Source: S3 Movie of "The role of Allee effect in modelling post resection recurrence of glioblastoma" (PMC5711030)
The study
The authors model how glioblastoma grows back after surgical removal. To inform the model, they grow human glioblastoma cell lines in sparse cultures, film them for days, and measure how the area covered by cells changes at different cell densities.

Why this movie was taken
It is an example of the segmented time-lapse recordings behind those measurements. It shows U87 cells, a standard human glioblastoma line, untreated, in an uncoated plastic dish in DMEM with 10% serum at 37°C and 5% CO2. Imaging is phase contrast with a 10x objective, one microscopic field, single panel. There is no fluorescent marker: the blue overlay is the area the software detected as occupied by cells, from a threshold on local intensity variation. Cultures in the study were seeded at about 3 to 100 cells/mm2; the density for this field is not stated. Images were collected every 10 min; the printed clock runs from 0 h to 44 h. Scale bar 100 µm.

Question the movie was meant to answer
How does the area covered by cells change over time in a low-density culture?

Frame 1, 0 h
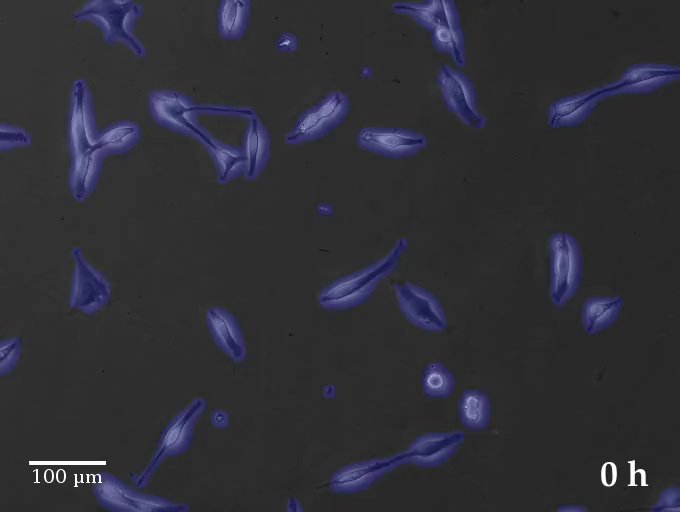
These are U87 glioblastoma cells on bare plastic, anchored by integrins to proteins adsorbed from the serum. Actin pushes out protrusions while myosin pulls in the rear, so each cell can crawl as well as spread. Serum growth factors also keep the cells cycling, typically dividing about once a day or somewhat slower in other work. Covered area therefore combines cell number, spreading per cell and overlap: division and flattening raise it, while rounding, death or clustering lower it. The experiment asks how that balance plays out when cells have plenty of free surface.

At 0 h the culture is sparse but already attached. I count roughly 30 cells in about 0.6 mm², or near 50 cells/mm², with most of the plastic empty. Most cells are spindle-shaped and bipolar, with thin processes at one or both ends, which suggests a polarised, motile state; a few are broader and triangular. Some already touch, including a trio linked by long processes in the upper left, so contact is not absent even here. Two compact, bright cells below the centre are rounded up, and the figure-eight one is probably finishing division, though poor attachment could look similar. The mask includes the phase halo, so it overestimates true footprint, particularly around thick cells. The smallest detected specks are probably debris or cell fragments.

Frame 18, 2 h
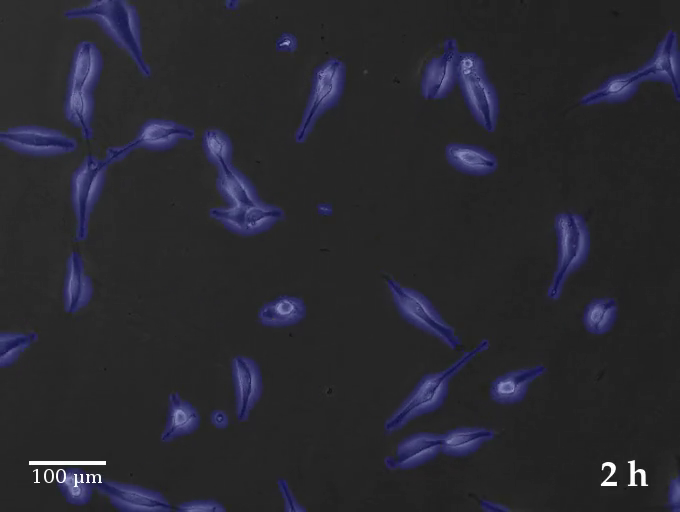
The cells are moving and reshaping quickly, but covered area shows no net gain: it dips to about 12% of the field near 1 h and returns to about 13%, because spreading in some cells is offset by retraction in others. One spindle cell above the centre glides about 100 µm, near 35 µm/h, so even solitary cells soon sample new surface. Its neighbour rounds up, then sprouts processes and re-spreads near the same place on a steeper axis without dividing. That suggests a reset of polarity: myosin contracts the cell, adhesions let go, and actin rebuilds a front elsewhere.

The long central cell touches a neighbour, then withdraws its far process, compacts and moves away, consistent with contact inhibition of locomotion, though spontaneous tail release could look the same. Contact does not always separate cells: the linked trio draws into a tighter chain.

Two cells look mitotic. The round cell below the centre pinches into two lobes within about 10 min and later spreads as a spindle with a rounded body still on its flank, so it probably divided. At the lower-left edge, a spindle rounds before 2 h and is two-lobed by the end of the interval, another probable division. The figure-eight cell, by contrast, re-spreads as one.

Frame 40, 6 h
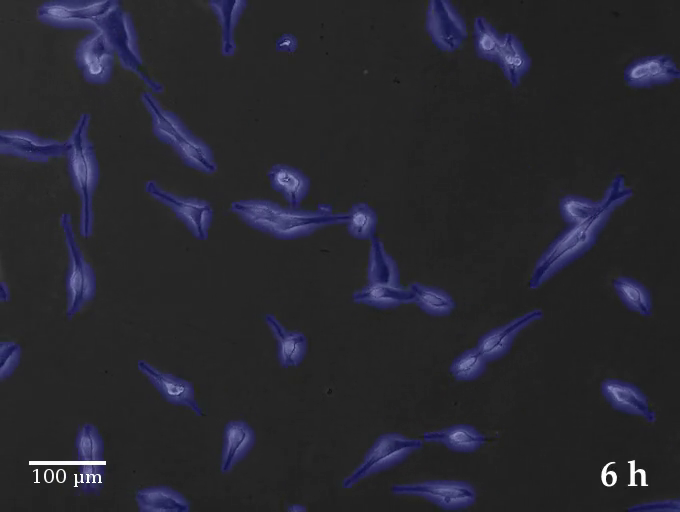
Several cells have now reached mitosis, so cell number rises, but covered area climbs only modestly, from about 13% to 14% of the field, because a dividing cell first gives up its footprint. As is typical of mitotic entry (PMC6122981), the cells dismantle most adhesions before rounding. The compact cell left of centre, the one that withdrew from its neighbour, becomes a smooth sphere, stays round for a little over an hour, then cleaves. By about 5.5 h its daughters have spread into two bodies joined by a thin strand, probably a midbody bridge or retraction fibre, which is soon gone. The neighbour it had touched also rounds and is replaced by two cells, and one in the upper left pinches into a figure eight and re-spreads as two bodies end to end, a third division. The spindle lower right of centre, formed by the earlier round cell, now holds two bodies, confirming that division.

Daughters disperse quickly: one moves away while its sister joins the neighbouring pair, making a new contact cluster. The upper-left chain partly breaks up, so contacts are transient.

Pre-mitotic rounding now offers an alternative to the contact inhibition I suggested earlier. A lower-left cell rounds into a smooth sphere and becomes a figure eight, yet re-spreads as apparently one, so cleavage may have failed or one daughter is hidden.

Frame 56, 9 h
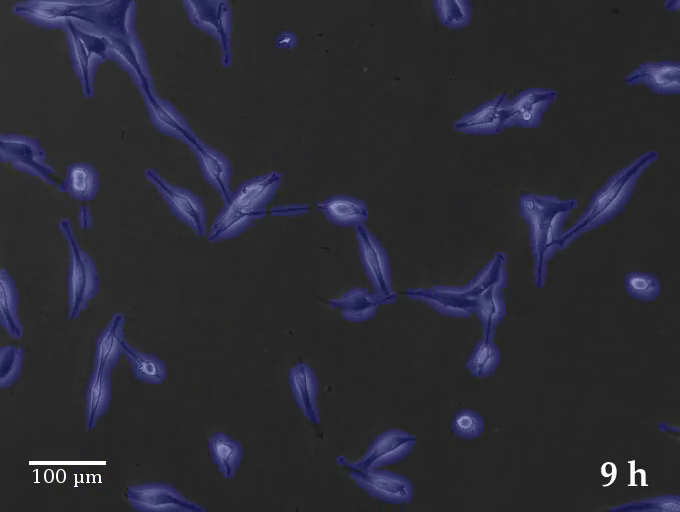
Crawling cells are now meeting tip to tip and holding on, so the culture is gathering into chains, while re-spreading cells lift covered area from about 14% to nearly 16% of the field. A nearly continuous line of end-to-end contacts now runs from the upper-left group to the centre and on to the cluster right of it. Adhesion between cells, perhaps through N-cadherin, could hold these contacts, but sparse cells also meet by chance.

Partnerships keep changing. One central cell pulls away from its neighbours, trailing a process of nearly 100 µm, as expected when the front advances before rear adhesions release; the mask misses parts of this thin tail. The overlapping pair at right slides apart, exposing footprint without any growth. Below the centre, a lone cell reverses polarity within about an hour, then creeps along its new axis.

A spindle cell at far left rounds up, leaving a fine remnant, probably a retraction fibre, so mitosis is likely. The lower-right cell has stayed round for about 2 h without cleaving, so mitotic delay or weak adhesion is possible.

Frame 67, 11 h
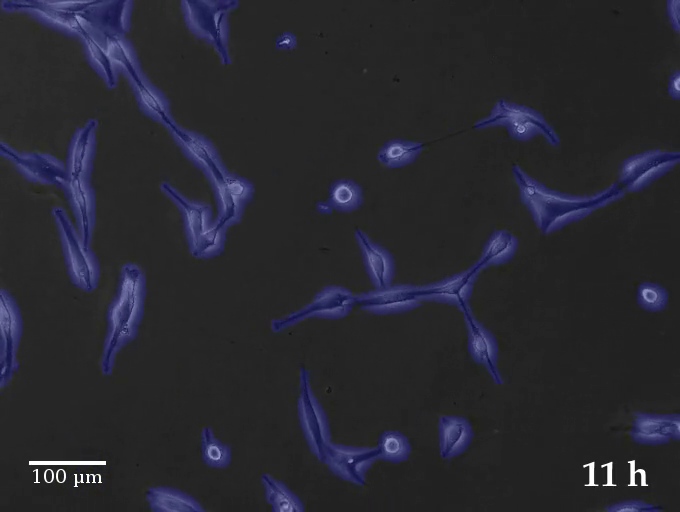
One division is now confirmed: the far-left cell that rounded up pinches into a figure eight soon after 9 h, and by 11 h its two daughters lie end to end as spindles. They separate along the line of the remnant beneath the mother, which fits retraction fibres orienting division, as shown in other cells. Regaining a spread footprint took the daughters roughly an hour.

That gain is offset elsewhere. The central cell withdraws its long process, becomes a smooth sphere by about 10 h and stays round, probably in mitosis, breaking the chain on both sides. At lower left, a compact cell draws in against its spindle neighbour until the two share one outline, hiding area through overlap.

The cluster right of centre instead extends into a branched chain, and the upper-right pair draws its link into a thread the mask misses, so adhesion outlasts separation.

The round lower-right cell I suspected of mitotic delay re-spreads undivided, favouring transient loss of adhesion.

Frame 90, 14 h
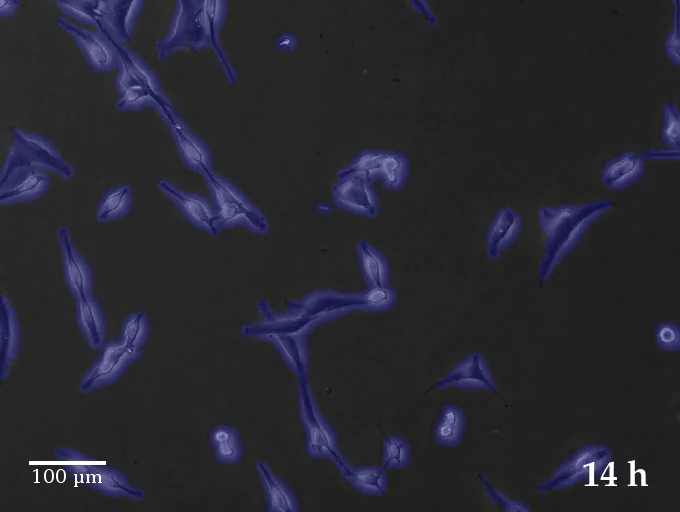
Several cells enter division almost together, and their rounded phases cancel much of the area gain, so coverage creeps from about 15.5% to 16% of the field. Below and left of the centre, a cell compact since about 10 h becomes a smooth sphere, cleaves after 13 h and is now two tightly joined bodies; another, lower right of centre, gives up its triangular spread and pinches into a figure eight within roughly an hour and a half. At left, a third sphere becomes two daughters re-spreading end to end. A spindle at the bottom edge also rounds for over an hour and cleaves before 13 h, and an upper-left chain cell rounds and looks two-lobed near 12 h, a probable division.

The chains are being rewired. The branched cluster sheds two cells, while a spindle below extends to its left end and makes a new contact. The upper-right pair's thread thickens and shortens, drawing the cells together, probably by actomyosin pulling through adhesion. At lower left, a compact cell leaves the shared outline, confirming overlap.

The central round cell is probably mitotic: a deep furrow splits it into two lobes near 11.5 h, but within about 10 min the lobes share one outline again. It then joins that pair and re-spreads as one cell, so cleavage may have failed, although overlap could hide a daughter.

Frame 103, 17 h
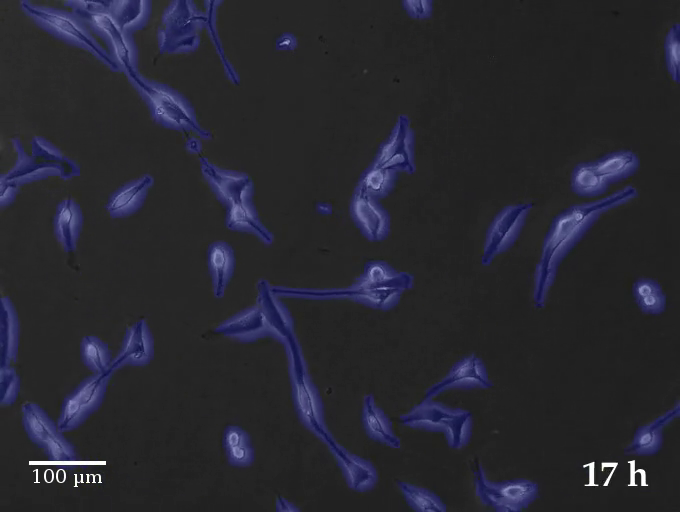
The population is still adding cells, but post-mitotic re-spreading is uneven, so covered area gains only slightly, from about 16% to 17% of the field. The two-lobed spindle at left separates into two cells within about half an hour, supporting my division reading. A cell at far right, compact since about 8 h, has been a smooth sphere for at least 3 h when it pinches into a figure eight after 16 h: probably a division after a prolonged mitosis, since other spheres here cleaved within about an hour or two. The figure eight lower right of centre flattens into one branched outline, possibly two touching daughters. By contrast, the one lower left of centre is still two tight spheres after more than 3 h; slow adhesion or delayed abscission could explain this, and its viability is uncertain.

Migration keeps remodelling the chains. The upper-left chain snaps, leaving a small fragment in the gap, probably torn process, and sheds a compact cell that crawls away. In the branched cluster, a broad cell collapses into a tether over 100 µm long as its body moves right, consistent with rear adhesions holding while the body contracts forward. That sacrifices much of its footprint, offsetting area gained elsewhere.

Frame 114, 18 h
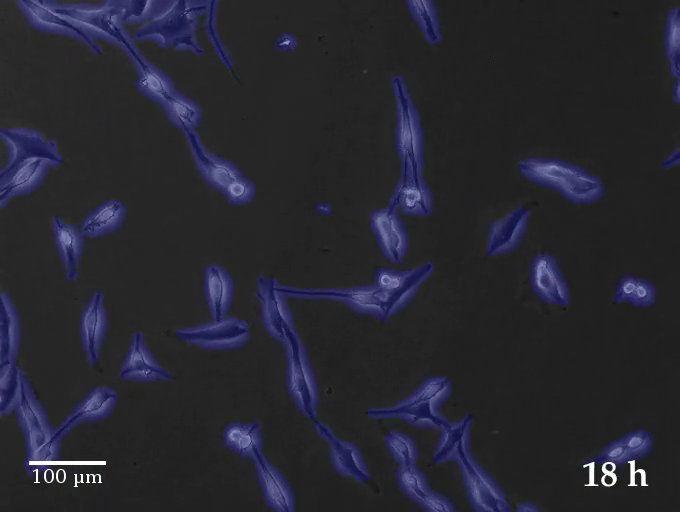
Cells are trading spread area for mobility and new contacts: covered area dips to about 16% of the field near 17 h, then climbs to about 18% as cells re-extend. The long crescent cell at right withdraws its upper process, then its lower one, and compacts from nearly 200 µm to about 70 µm without dividing. That is consistent with adhesions releasing while myosin contracts the body. The neighbouring upper-right pair instead merges into one elongated outline, where overlap could hide a cell.

The upper-left break proves temporary: processes rejoin across the gap and the chain is continuous again. The lower-left trio disperses, while a cell leaving the branched cluster is touched by a neighbour's process, making a new contact.

A round cell on the branched cluster pinches into two small, equal bodies soon after 18 h, probably cleavage. The far-right figure eight stays tightly rounded, and the lower-left-of-centre doublet remains round even as a spindle reaches it, so delayed re-spreading persists and viability is unresolved.

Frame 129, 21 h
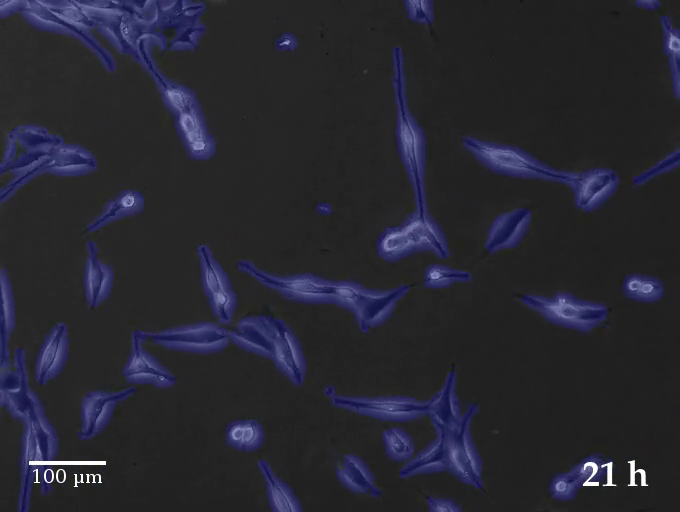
Division and contact remodelling continue together, and covered area rises slightly, from about 18% to 19% of the field. The clearest division is left of centre: a spindle cell rounds by about 19 h, pinches into a figure eight within roughly 40 min, and by 21 h is an elongated outline with a bright lower lobe, probably two daughters re-spreading end to end. The doublet on the branched cluster flattens by about 20 h, and a small cell then draws away from it along its own axis, which fits a completed division. By contrast, the lower-left-of-centre doublet is still round after about 8 h and the far-right one after nearly 5 h, far beyond ordinary post-mitotic delay; arrest or failed adhesion is possible.

The merged upper-right outline separates into two cells joined by a process, confirming that overlap hid one. The compacted cell below re-spreads along a new axis.

Left of centre, triangular, spindle and broad cells link into a new chain, while the upper-left chain shortens. A spindle briefly touches its rounded tip, then withdraws its front and compacts, consistent with contact inhibition, though the chain also pulls away.

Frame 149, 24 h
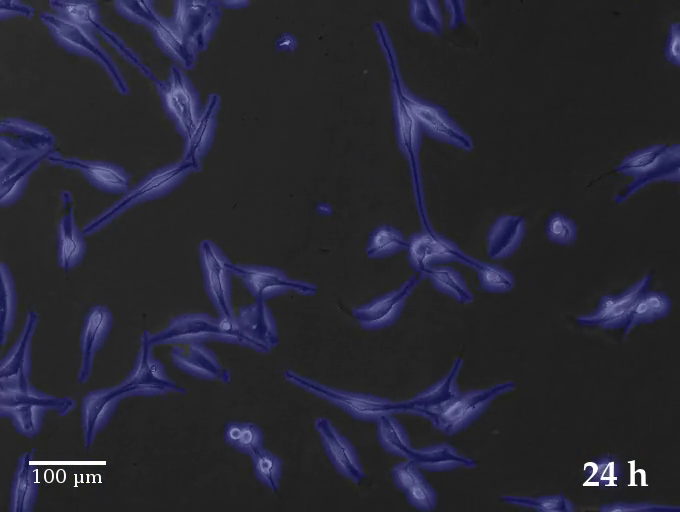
Migration and partner exchange dominate this interval: I see no clear new cleavage, yet covered area rises from about 19% to 22% of the field as cells spread, clusters open to expose footprint that overlap had hidden, and bodies move in from the upper-left edge. I now count very roughly 50 cells, against about 30 at 0 h, so proliferation is probably adding cells overall, although cells also cross the field edges.

The upper-right pair lets go within about half an hour. Its left cell withdraws its process, compacts, then meets the tall spindle and re-spreads along it by 24 h. Its right cell touches a neighbour, stretches into two bodies joined by a process, and by 24 h leaves a rounded cell behind; overlap is likelier than division, since no mitotic sphere came first.

A triangular cell near the centre pulls away from its chain on a thin tether and joins the cluster to its right, whose compact mass has opened into several cells. The upper-left chain gains a spindle end to end.

Both round doublets persist, the older for about 11 h, even with neighbours touching them. Arrest or failed adhesion remains possible.

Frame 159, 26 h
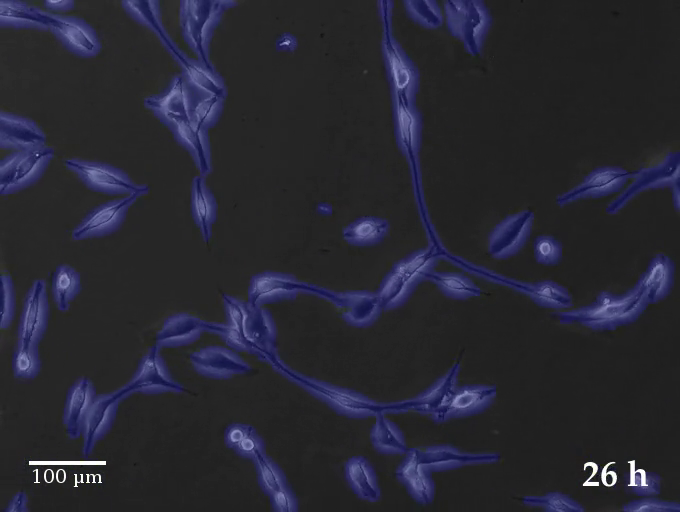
Migration joins separate groups into a network spanning much of the field, with no clear cleavage or gain in covered area. The triangular cell left of centre sends its process to the central cluster, while the long spindle below docks on the left group. Cells probably guide along or adhere to neighbours' processes, but chance encounters would also build links.

Each join costs another contact. The long upper-left spindle releases one end within about 20 min, compacts, then re-extends to meet a neighbour tip to tip. Its other partner reverses direction, rounds and travels roughly 50 to 60 µm in about half an hour, fast for these cells. Another spindle leaves the left-of-centre group and reaches the upper-left chain.

I should revise the arrest reading for the far-right doublet: its two bright spheres merge into one body within about 20 min and spread against the crescent cell. Delayed re-spreading is likely; the daughters may have reunited into one cell, or the crescent may hide one. The older doublet stays round after about 13 h, so failed adhesion or arrest still fits there.

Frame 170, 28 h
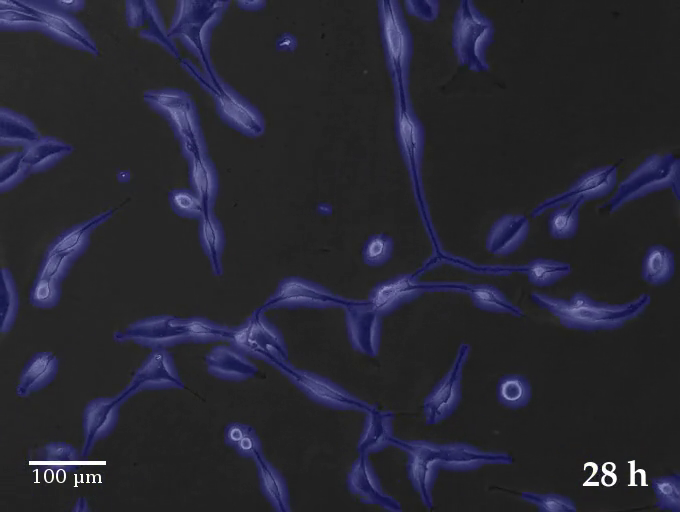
The cells keep swapping contacts, so the network seen at 26 h is unstable and covered area again shows no clear gain. The tip-to-tip pair at left separates. One cell backs away and docks on the neighbour below, while the other re-extends toward the upper-left chain and, on meeting it, collapses into a compact body held by a short process, all within about 20 min. Adhesion probably holds the tip while myosin shortens the cell. That cluster also splits, and the small spindle beneath it detaches and rejoins.

Lower right of centre, a bright, elongated cell leaves its chain and becomes a smooth sphere within about 20 min, probably entering mitosis, though it has not cleaved. Rounding need not mean division: the cell at the branched chain's right tip rounds, then re-spreads undivided.

At right, the body formed from the far-right doublet rounds into a single cell and separates from the crescent, with no second cell in view, so reunited daughters remain possible. The old doublet stays round after about 15 h, still favouring arrest or failed adhesion.

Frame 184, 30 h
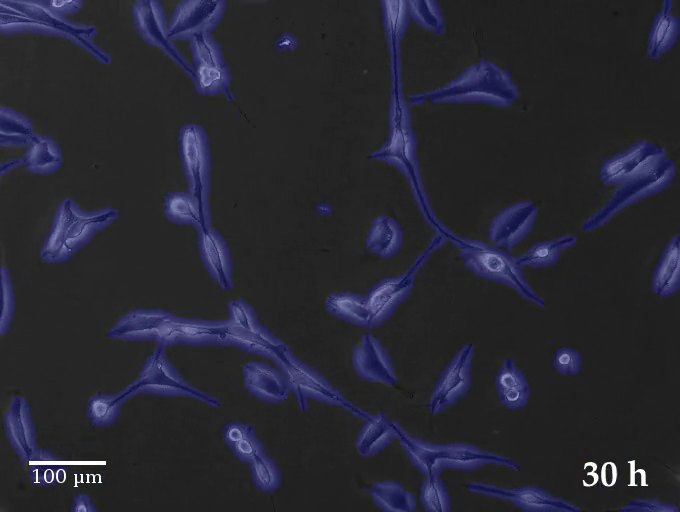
Mitosis adds cells while migration breaks the network apart, so covered area slips slightly, from about 22% to 21% of the field. The sphere lower right of centre, which I suspected was entering mitosis, becomes irregular and then pinches into a figure eight around 29 h, confirming division. Its daughters remain rounded at 30 h, so their footprint is not yet recovered.

Above them, two cells pull free of the branched chain as their processes thin and snap. One meets the long crescent cell, which drops its extended shape within roughly half an hour, moves toward the chain and docks on the process left behind. Adhesions probably release while myosin shortens the body. The displaced cells compact, one re-extending beside the newcomer and the other left isolated and round.

The cell linking the left group to the central cluster also retracts, splitting the network. At upper left, a smooth sphere at the chain's tip lasts about 50 min and then pinches into two bright lobes, a probable second division. The old doublet stays round after about 17 h.

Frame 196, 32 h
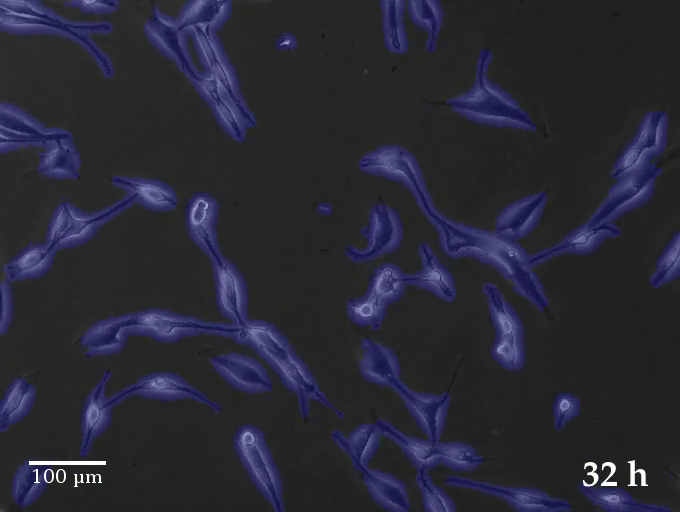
The culture turns recent divisions into spread cells while its network breaks and re-forms, and covered area rises from about 21% to 23% of the field despite some retraction. The confirmed division lower right of centre recovers quickly: within roughly 20 min its tight daughters begin re-spreading, and by 32 h they form one elongated outline about 110 µm long, still touching or overlapping. At upper left, the two lobes flatten into parallel spindles, completing that division.

I should soften the arrest reading for the old doublet: near 31 h its lower daughter flattens along the neighbouring cell, so it regains adhesion after almost 18 h rounded. Its sister stays a bright sphere at the neighbour's end.

The long link above the branched chain thins to a thread and snaps after about 31 h, and both ends recoil, consistent with actomyosin tension on a weakening contact. Elsewhere, the left triangular cell extends a process to a cell just leaving its neighbours, and the compact cell on the branched chain bridges to the upper-right pair. The tall cell left of centre compacts into a bright, slightly lobed body, possibly entering division.

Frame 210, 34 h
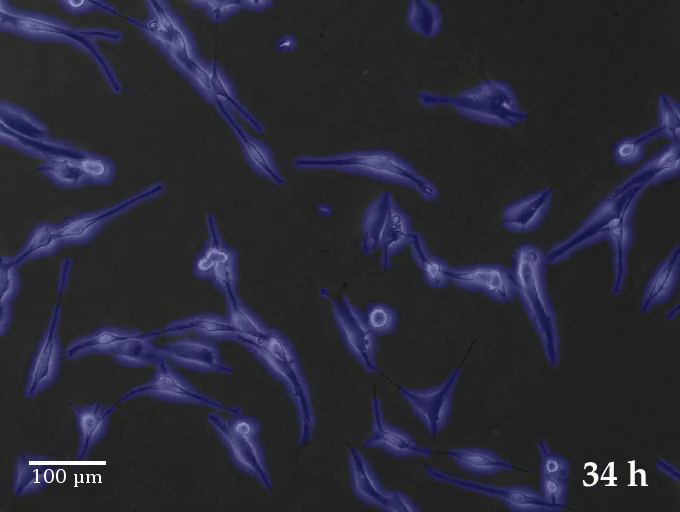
Two more cells probably divide, but their rounded phases again offset area gained elsewhere, so coverage shows no clear gain. The bright body left of centre, suspected of entering division, becomes one compact sphere, then pinches into lobes late in the interval; blebbing is still possible. The spindle linked to the left triangular cell crosses to the cluster above, rounds and becomes two-lobed within about half an hour, so migration continues until shortly before rounding.

Near the centre, a cell stretched between two neighbours draws in its processes and is a smooth sphere within about an hour, probably entering mitosis. At lower right, two round cells appear to approach and meet, so this figure eight probably reflects contact, not cleavage.

I should qualify the recent daughters' recovery: they compact again into two bright bodies, travel upward and become a link to the branched chain. That chain's upper arm thins and breaks, releasing a free spindle. The old doublet's sphere persists.

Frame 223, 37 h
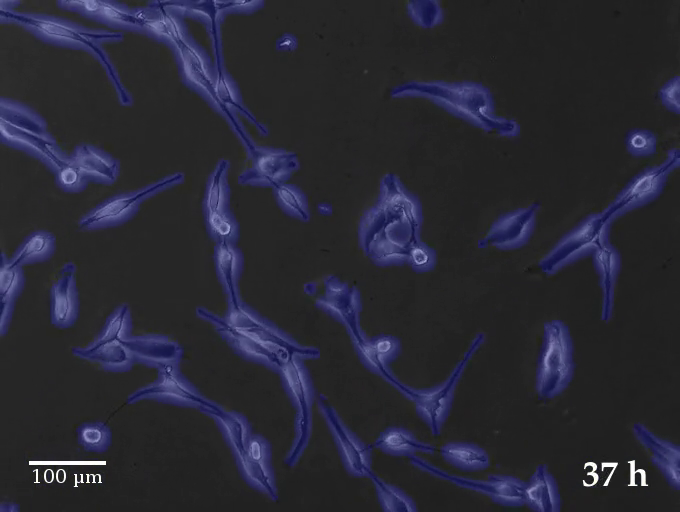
Mitosis continues to add cells, but daughters re-spread unevenly while neighbours retract, so coverage dips to about 22% of the field near 36 h and ends near 23%, no gain. The sphere near the centre divides, pinching into a figure eight by 35 h. About an hour later one daughter is still round, while its sister has probably flattened into the new bridge to the triangular cell below. The lobed body left of centre resolves into two spindles end to end, making division likelier than blebbing, though a small bright lobe remains.

Not every cleavage seems to finish. In the upper-left cluster, the two-lobed cell returns to one outline within about 20 min and re-spreads as one broad cell, so its furrow may have regressed; overlap is the alternative. Its neighbour then becomes a smooth sphere.

At lower left, a cell becomes a smooth sphere tethered by a fine strand, probably a retraction fibre, and slightly elongates by 37 h; mitosis is likely.

The central cluster loses the tall cell to its right, which shortens by roughly a third, and its freed arm folds back around a patch of bare plastic, probably under actomyosin tension. Above it, a spindle draws in its front, reverses, then docks on the upper-left chain and spreads there. The old doublet's sphere persists.

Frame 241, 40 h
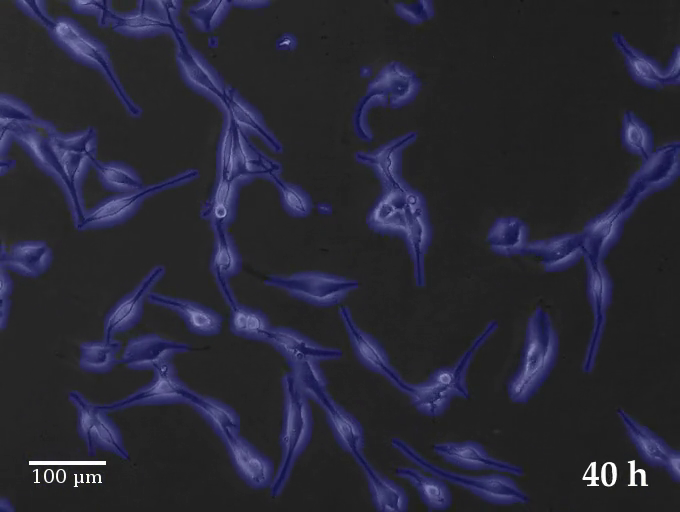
The latest mitoses are becoming new spread cells, and covered area rises from about 23% to 25% of the field even though some neighbours compact. The tethered lower-left sphere pinches into a figure eight within about half an hour, confirming division. Its daughters re-spread over the next 2 h, touching each other and the process of the neighbouring cell. In the upper-left cluster, the newer sphere also becomes two-lobed and flattens, probably a second division. Left of centre, a rounding cell is now a bright doublet, possibly dividing.

The last sphere of the old doublet flattens between 37 and 38 h and merges into the spread cells beside it. It was therefore still able to adhere about 24 h after cleavage, which argues against death.

The daughter still round near the centre sends out a thin process, leaves its neighbour and moves roughly 90 µm to the triangular cell while its body stays rounded. Migration evidently resumes before full flattening.

Contacts keep turning over. The bridge above that pair thins and parts by 40 h. At right, a spindle compacts, re-extends to the branched chain, then collapses against it, probably by myosin contraction on an adherent tip. The formerly round upper-right cell elongates and docks too.

